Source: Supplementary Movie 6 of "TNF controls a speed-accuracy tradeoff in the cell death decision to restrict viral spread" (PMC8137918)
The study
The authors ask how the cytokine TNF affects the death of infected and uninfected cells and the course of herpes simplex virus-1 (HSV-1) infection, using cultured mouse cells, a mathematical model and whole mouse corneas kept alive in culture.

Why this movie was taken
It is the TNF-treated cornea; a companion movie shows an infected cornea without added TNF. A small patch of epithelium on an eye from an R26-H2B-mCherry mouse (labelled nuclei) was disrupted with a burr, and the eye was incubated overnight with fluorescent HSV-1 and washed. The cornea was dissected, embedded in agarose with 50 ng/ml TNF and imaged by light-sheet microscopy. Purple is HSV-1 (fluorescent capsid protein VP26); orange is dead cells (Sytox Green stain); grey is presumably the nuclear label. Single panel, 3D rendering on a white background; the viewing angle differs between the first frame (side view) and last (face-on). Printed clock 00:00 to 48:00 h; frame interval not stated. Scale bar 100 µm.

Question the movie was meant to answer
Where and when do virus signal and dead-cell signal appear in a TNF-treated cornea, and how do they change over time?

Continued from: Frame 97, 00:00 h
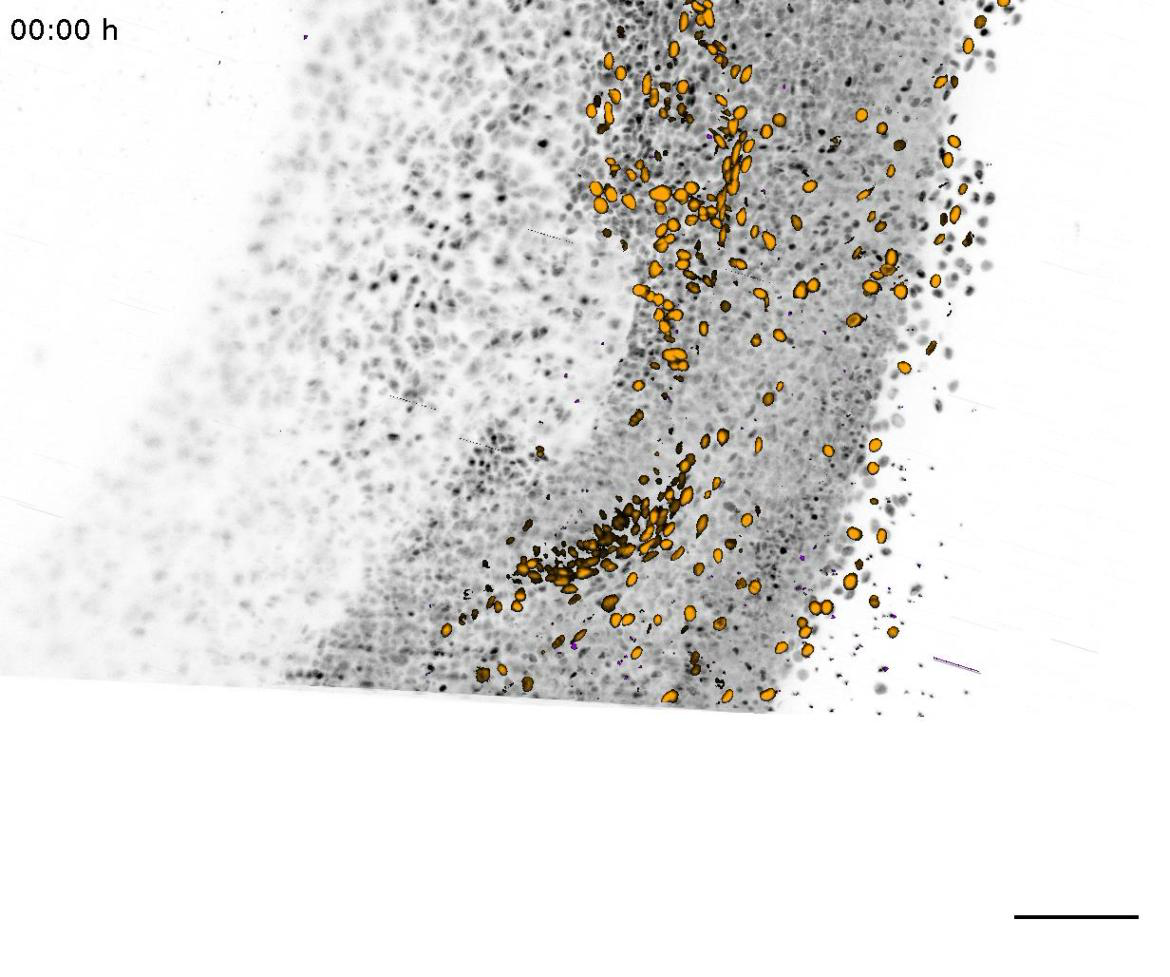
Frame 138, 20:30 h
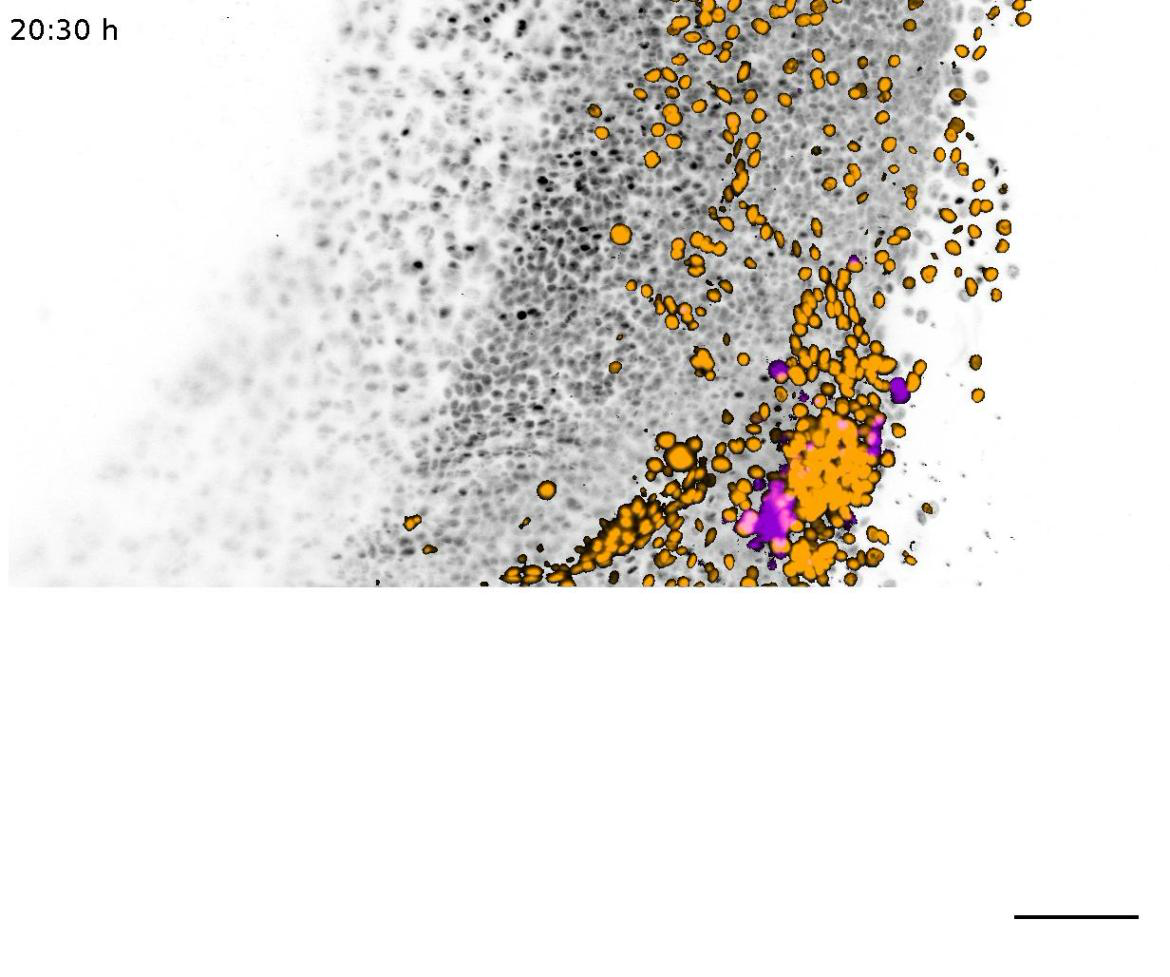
The epithelium closes its wound while infection takes hold in a zone where cells are already dying. By about 02:30, densely packed nuclei have slid over the nuclear-poor patch and covered it, while the sparse stromal nuclei and the dead crescent stay almost in place. This is what sheet migration looks like, so the patch was probably the burr wound.

Sytox-positive area above the crescent roughly doubles in the first five hours, partly because dead cells appear to ride in with the sheet. Only then, at about 05:00, does a first small VP26 patch appear among them. It builds to a cluster of about 2,000 µm² by 19:00–20:00, consistent with capsid production in neighbouring cells. Some VP26 overlaps Sytox, but most dead cells lack it: they may be uninfected cells killed by TNF or injury, or infected cells that died before making much capsid protein.

From about 10:00 the mixed cluster compacts and moves, roughly 110 µm toward the outer surface by 17:00 and then 120 µm along it by 20:30. The crescent stays fixed and probably lies beneath the sheet; keratocytes die under an epithelial abrasion in mice (PMC4361664). Mostly unstained nuclei lie in the cluster's wake, so dead and infected cells are probably being carried, though successive new infections could contribute. TNF's role cannot be judged from this cornea alone.

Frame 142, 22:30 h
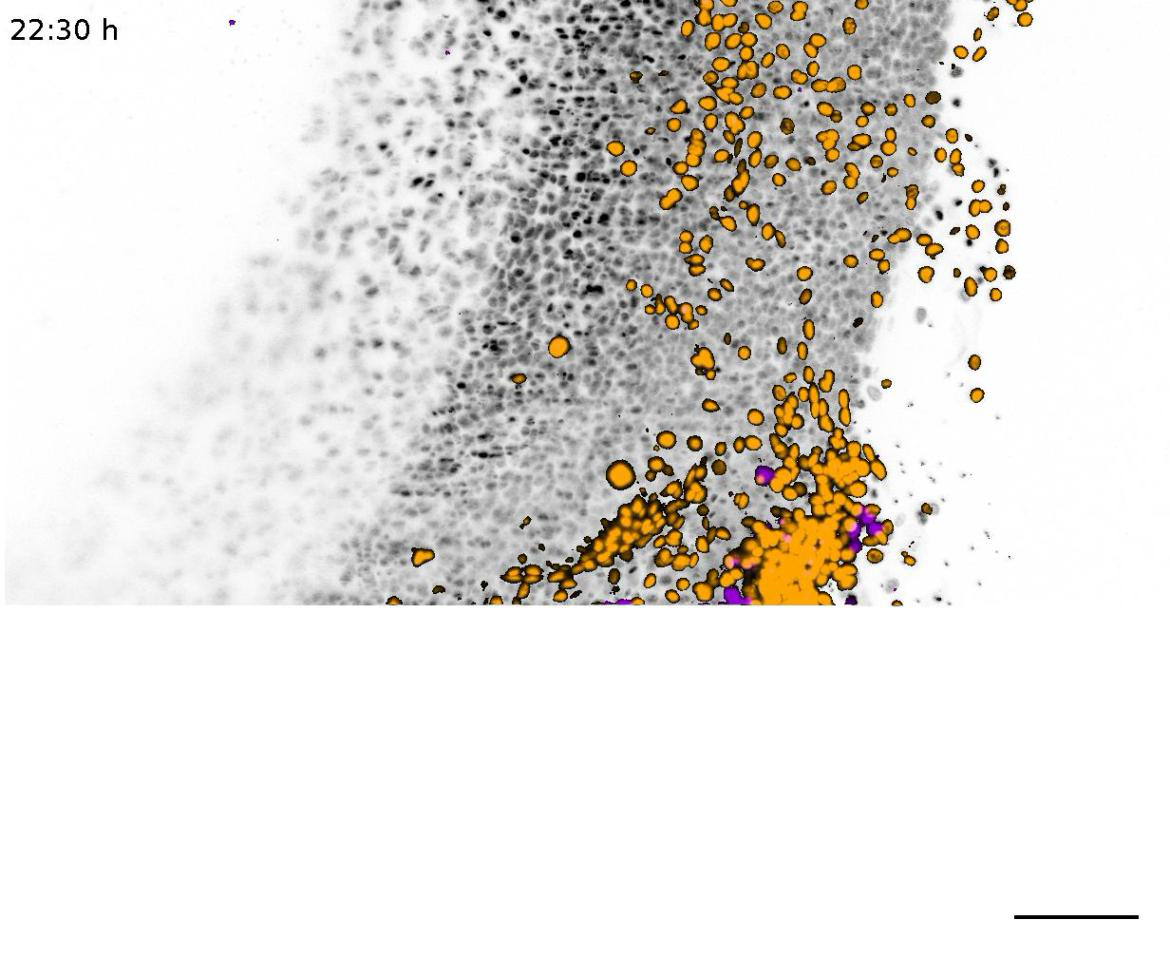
The epithelium carries the infected, dying focus along with it rather than spreading infection into the tissue behind. Over two hours the mixed cluster travels roughly 90 µm along the cornea, and an isolated VP26-positive spot at its trailing side keeps pace. Where unstained nuclei of the surrounding sheet can be followed, they slide the same way at about 30–40 µm/h, while stromal nuclei and the dead crescent stay put. That favours transport by a moving sheet over successive new infections or whole-cornea drift. The speed is close to wound closure in living mice, where corneal epithelium advanced about 280 µm in 10 h (PMC7441334). The crescent is probably dead stroma beneath the sheet.

Dead cells trail the cluster in a narrowing stream, and the wake fills with closely packed, mostly Sytox-negative nuclei and no evident VP26. VP26 dwindles mainly as the cluster reaches the displayed volume's edge; this is not evidence of viral clearance. Whether infection advances ahead cannot be judged.

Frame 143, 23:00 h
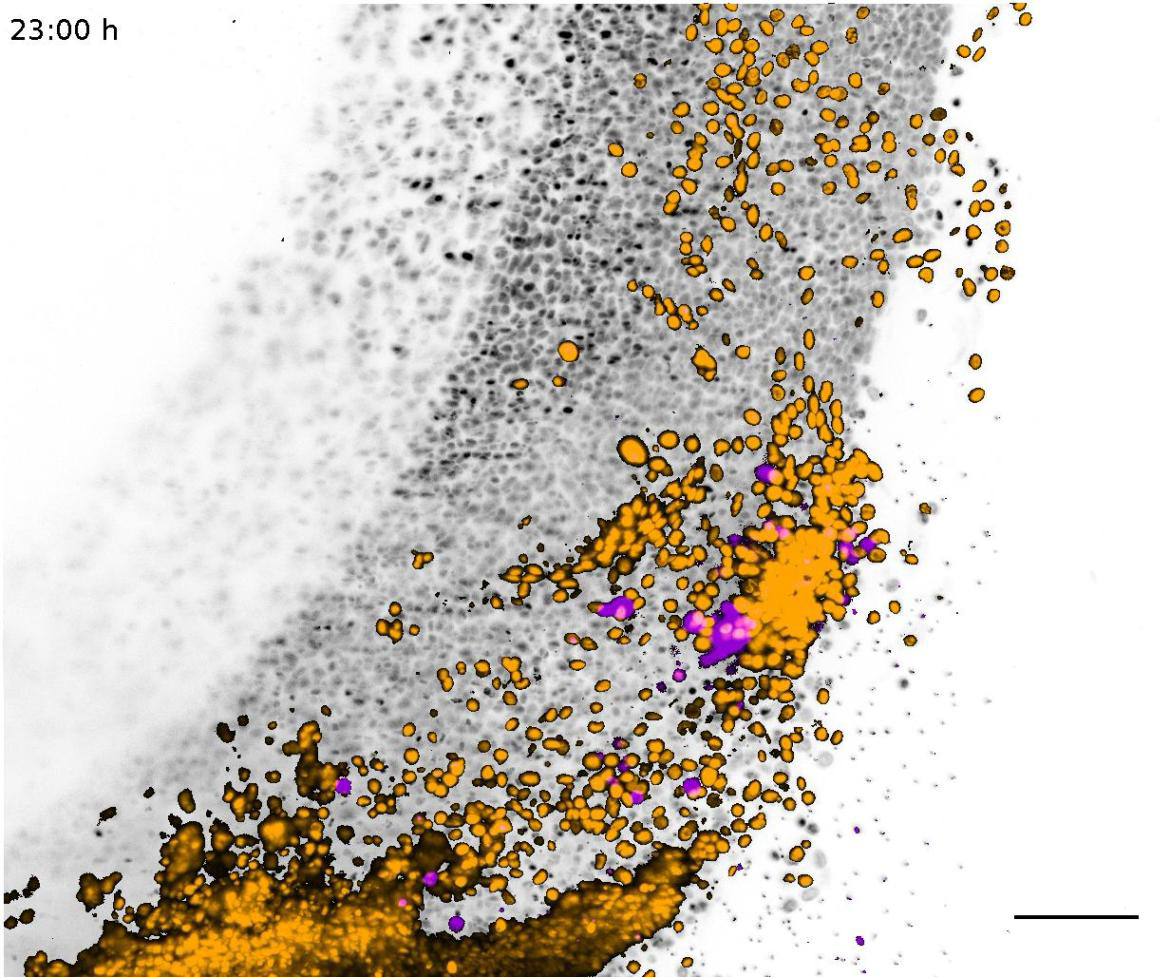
The infected, dying focus persists, and infection is not confined to it. A previously missing part of the cornea has come into the displayed volume, so most newly visible death did not happen in this half hour. Ahead of the cluster, many single Sytox-positive cells overlie closely packed, mostly unstained nuclei, with a thick dead band beyond. This may be damaged, cut or shed tissue. It looks heavier than the baseline rim death, but when it built up was hidden.

VP26 is strongest on the cluster's leading side, partly overlapping Sytox, confirming that its earlier dwindling was not clearance. A few VP26-positive spots lie roughly 100–250 µm ahead, perhaps separately infected cells or carried, shed ones. Most dead cells still lack VP26, so they may be bystanders or may have died before making much capsid.

The cluster's leading side advances about 20–30 µm, but the trailing VP26 spot hardly moves in this interval, so cells of the focus are not all carried at one steady speed.

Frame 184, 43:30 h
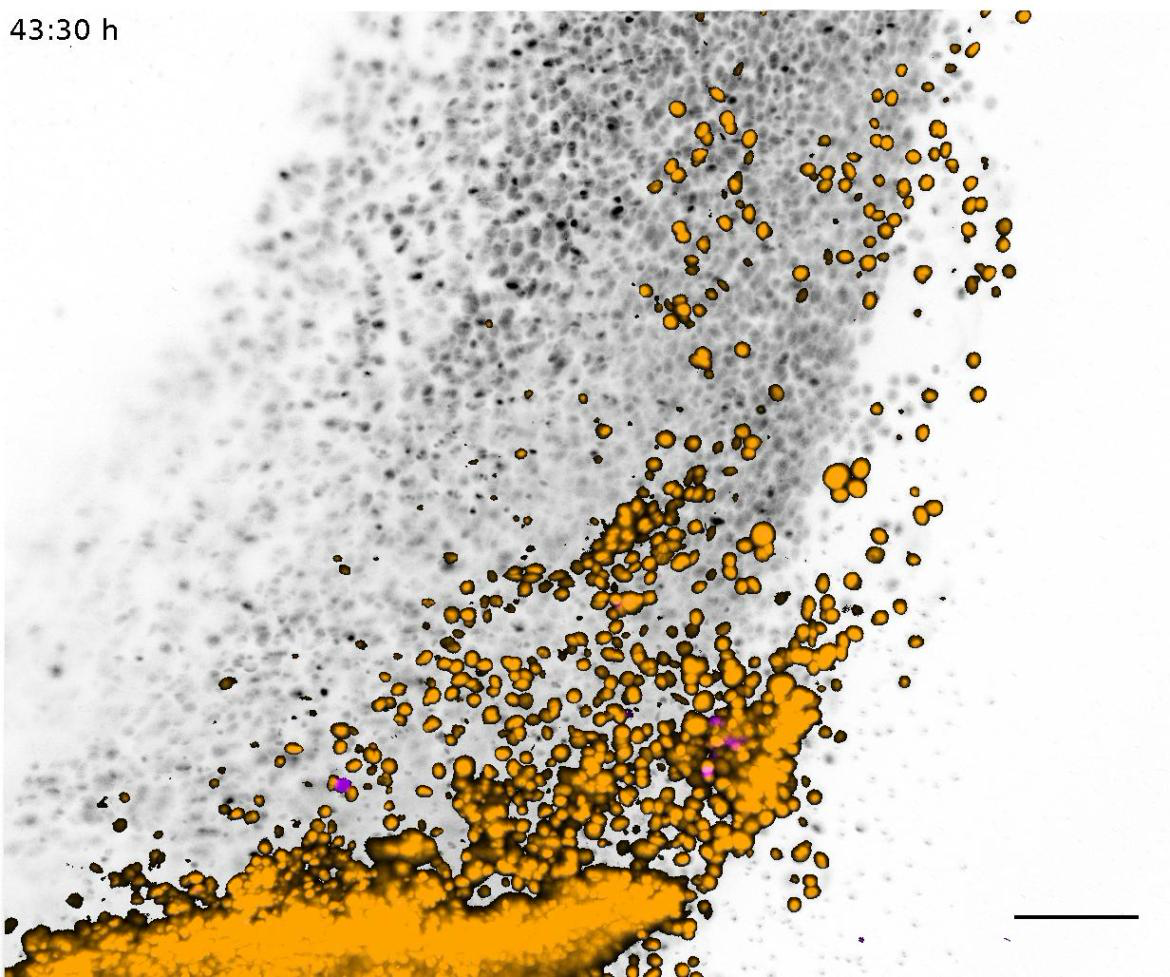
The infected focus runs out of VP26 while death spreads around it, as expected if infected cells die faster than new cells start making capsids. The mixed cluster travels about 110 µm by 30:00, then stalls as the epithelium behind it slows from about 20 to 5 µm/h or less. By 43:30 that epithelium slides again at 20–25 µm/h, yet the cluster stays put, perhaps held by the dead tissue ahead. Its VP26 declines within view from about 24:00, from roughly 1,800 µm² to 1,100 at 30:00, 600 at 36:00 and a few spots largely overlapping Sytox. A separate VP26-positive cell beside the crescent stays fixed, then loses nearly all its signal at 32:30 while a faintly tinted Sytox-positive body persists there, consistent with membrane failure and loss of capsid protein.

One isolated spot stays visible for 20 hours, which argues against uniform bleaching, though it could be a particle clump.

Sytox-positive cells without VP26 become denser around the stalled cluster, so bystander death is likely, though abortive infection or culture decline could contribute. Higher up, over 40% of Sytox signal vanishes between 32:30 and 33:00 while elongated dead cells and the outer fringe remain. A film of dead surface cells probably came away at once, though a change in imaging depth is possible. TNF's share still needs the untreated cornea.

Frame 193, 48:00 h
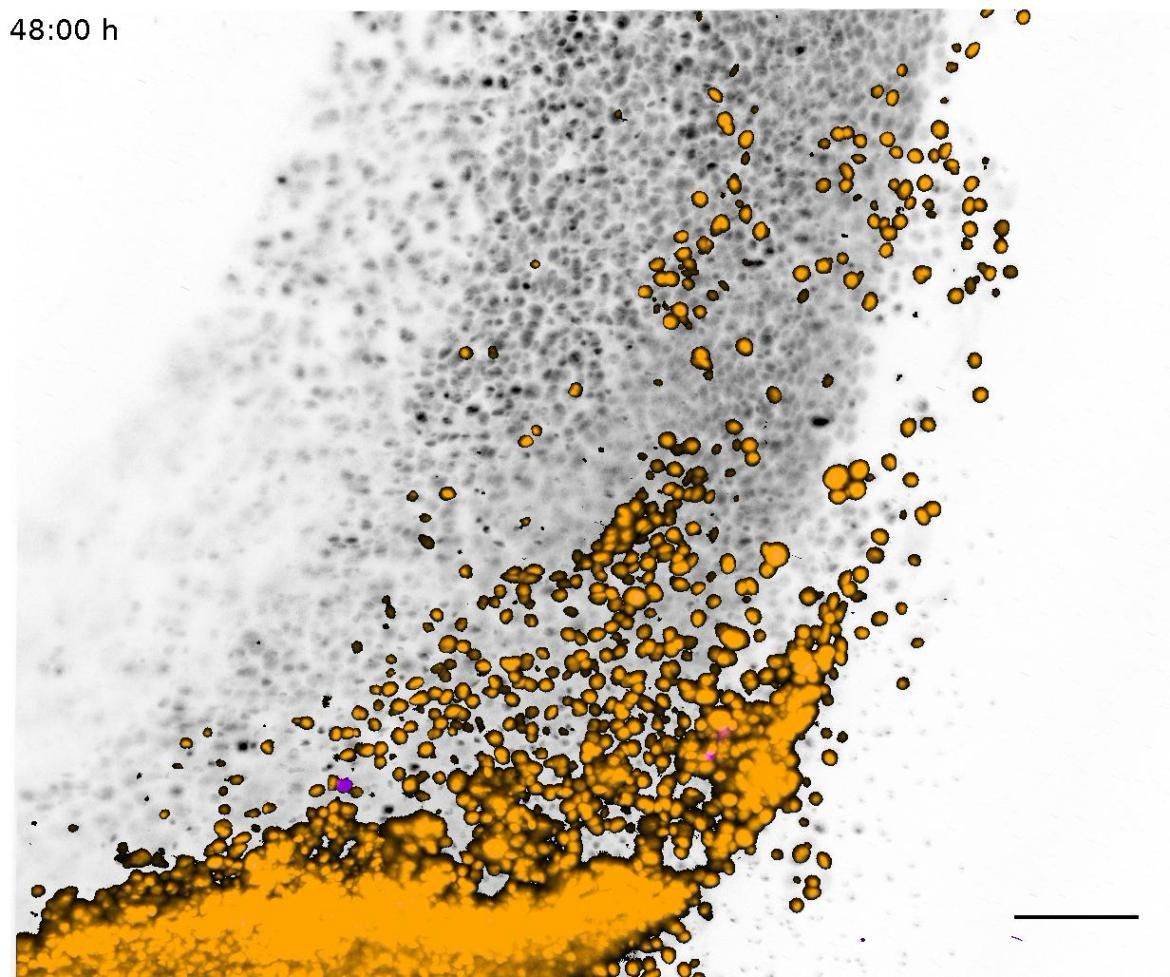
Visible infection is nearly exhausted by the end, while cells around the old focus keep losing membrane integrity. In the stalled cluster, VP26 falls to two faint, Sytox-overlapped spots, and the tinted dead cell between cluster and crescent loses its trace. No new VP26 focus appears, so dying cells probably lose or degrade capsid protein without replacement, though overlying Sytox could mask some.

Death advances slowly, without a new wave. The dead band accounts for most of the gain, covering about a fifth more area, while the zone between it and the crescent changes little. Those cells could be TNF-killed bystanders, abortively infected cells or casualties of prolonged culture. Upstream, mostly Sytox-negative epithelium keeps sliding toward the dead zone at roughly 15–30 µm/h, so the surviving sheet is still migrating, but the old focus no longer moves with it.

The isolated VP26 spot remains fixed and largely Sytox-negative, either a persisting infected cell or a particle clump. The pattern fits death limiting infection, but this movie alone cannot credit TNF.

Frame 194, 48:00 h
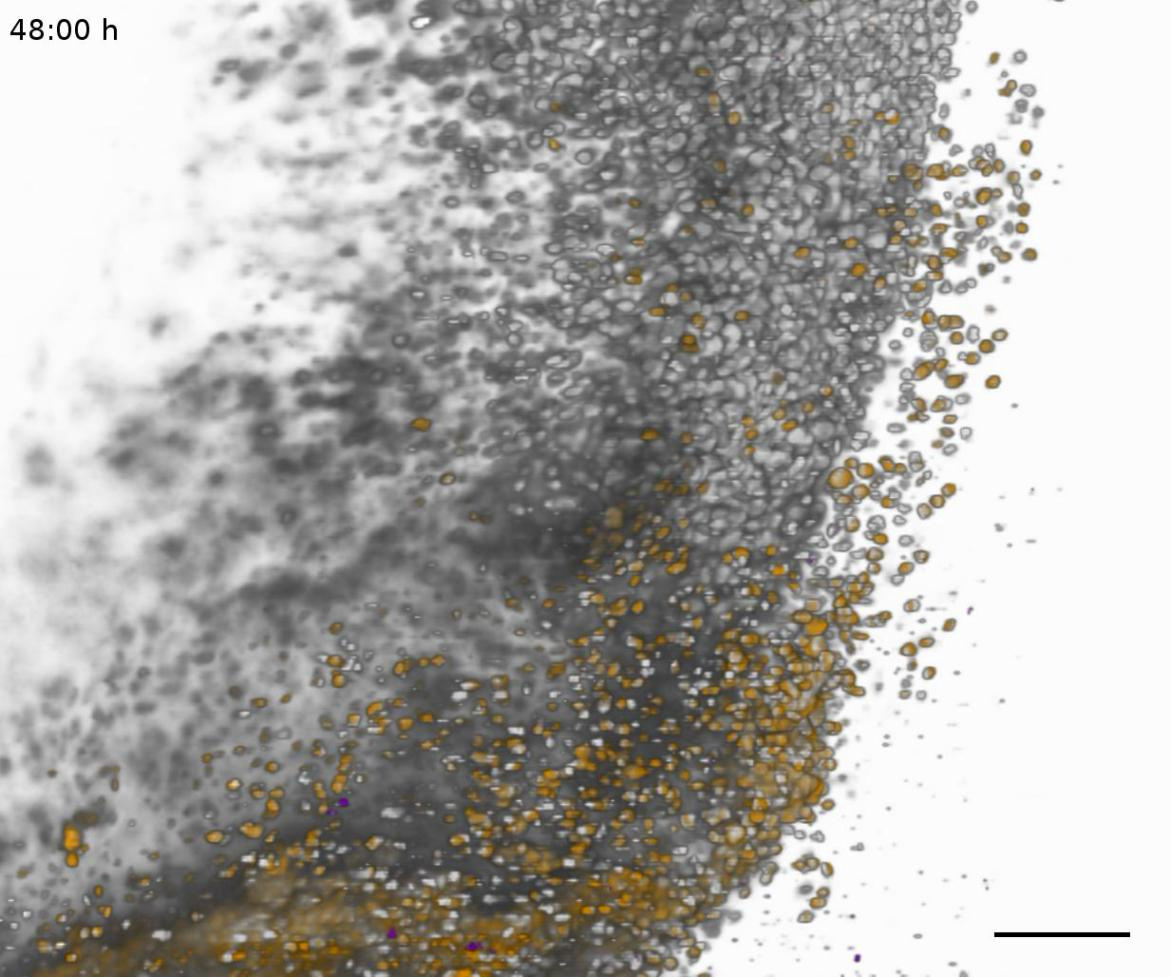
The cornea has not aged, since the clock still reads 48:00. A more opaque rendering and a slight turn change what shows, so the apparent drop in Sytox is not recovery or clearance of dead cells.

The epithelium above the old focus now reads as a continuous, closely packed sheet with only scattered Sytox-positive cells, so death remains regional. Along its outer face lies a loose fringe of separate cells, some Sytox-positive and some not. These are probably shed surface cells, perhaps some detaching before their membranes fail, which supports shedding as one route by which dead cells leave.

The dead band partly resolves into individual Sytox-positive bodies mixed with other nuclei, so it is not a solid mass of dead tissue.

The isolated VP26 spot persists with a faint companion, and two more spots appear within the dead band, probably masked by Sytox before. Residual infected cells or particle clumps therefore remain, but no spreading focus is visible.

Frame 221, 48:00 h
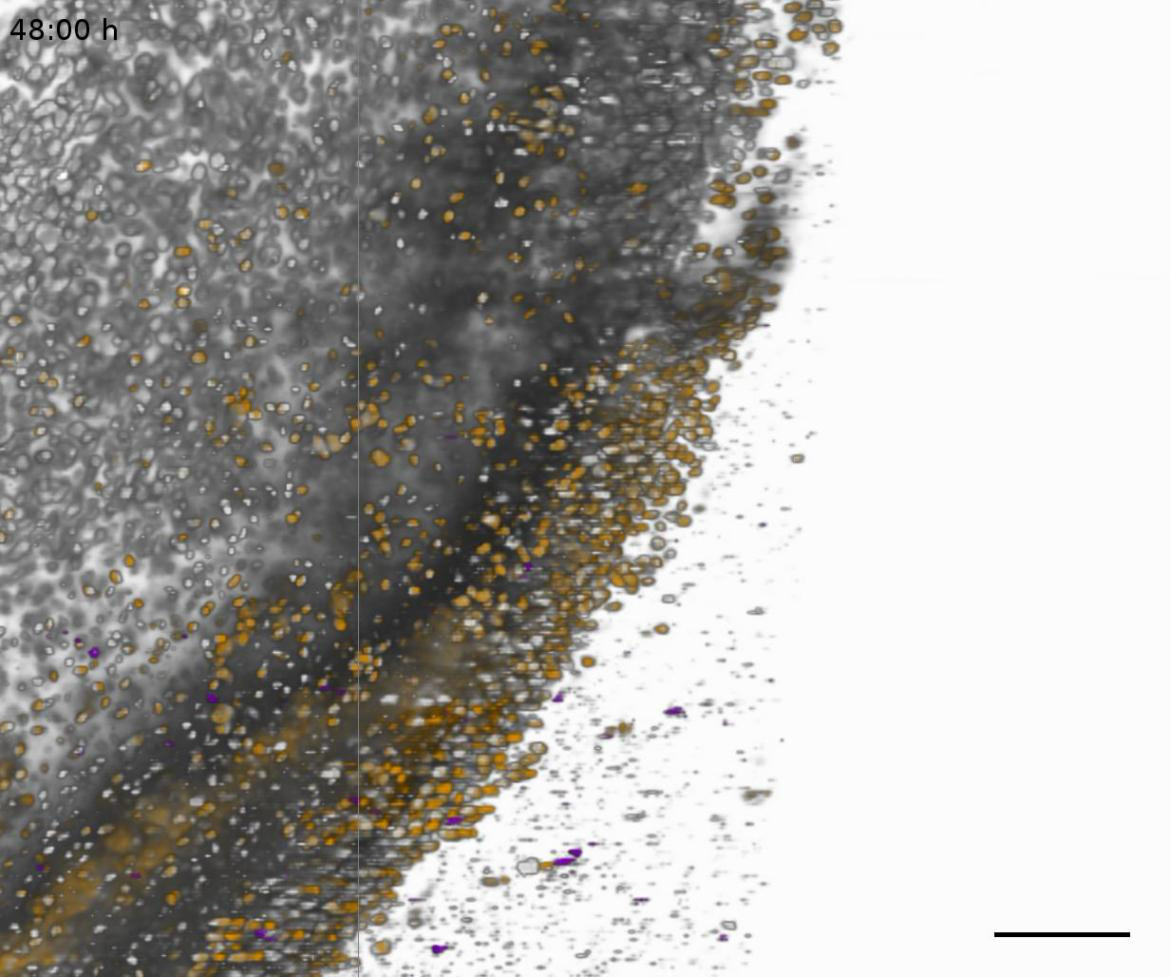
The cornea is still at 48:00, so no cells have died, moved or cleared virus; the continuing turn shows how the dead cells are layered. Much of what looked like a broad dead field collapses into a belt, very roughly 50–100 µm deep, along the tissue margin as it comes edge-on. Sytox-positive cells there mix with unstained bodies, while the neighbouring sheet is largely unstained with scattered single deaths. Death therefore looks concentrated in a marginal layer, probably damaged or shedding cells, though TNF-induced death could contribute. Part of the death seen between crescent and dead band was probably this layer overlying healthier tissue.

More VP26 spots come into view in and beside the belt, but several lie outside the tissue among small nuclear-signal debris. Those could be particle clumps or remnants of shed infected cells, which makes scattered spots weak evidence of ongoing infection. No clustered VP26 focus is exposed.

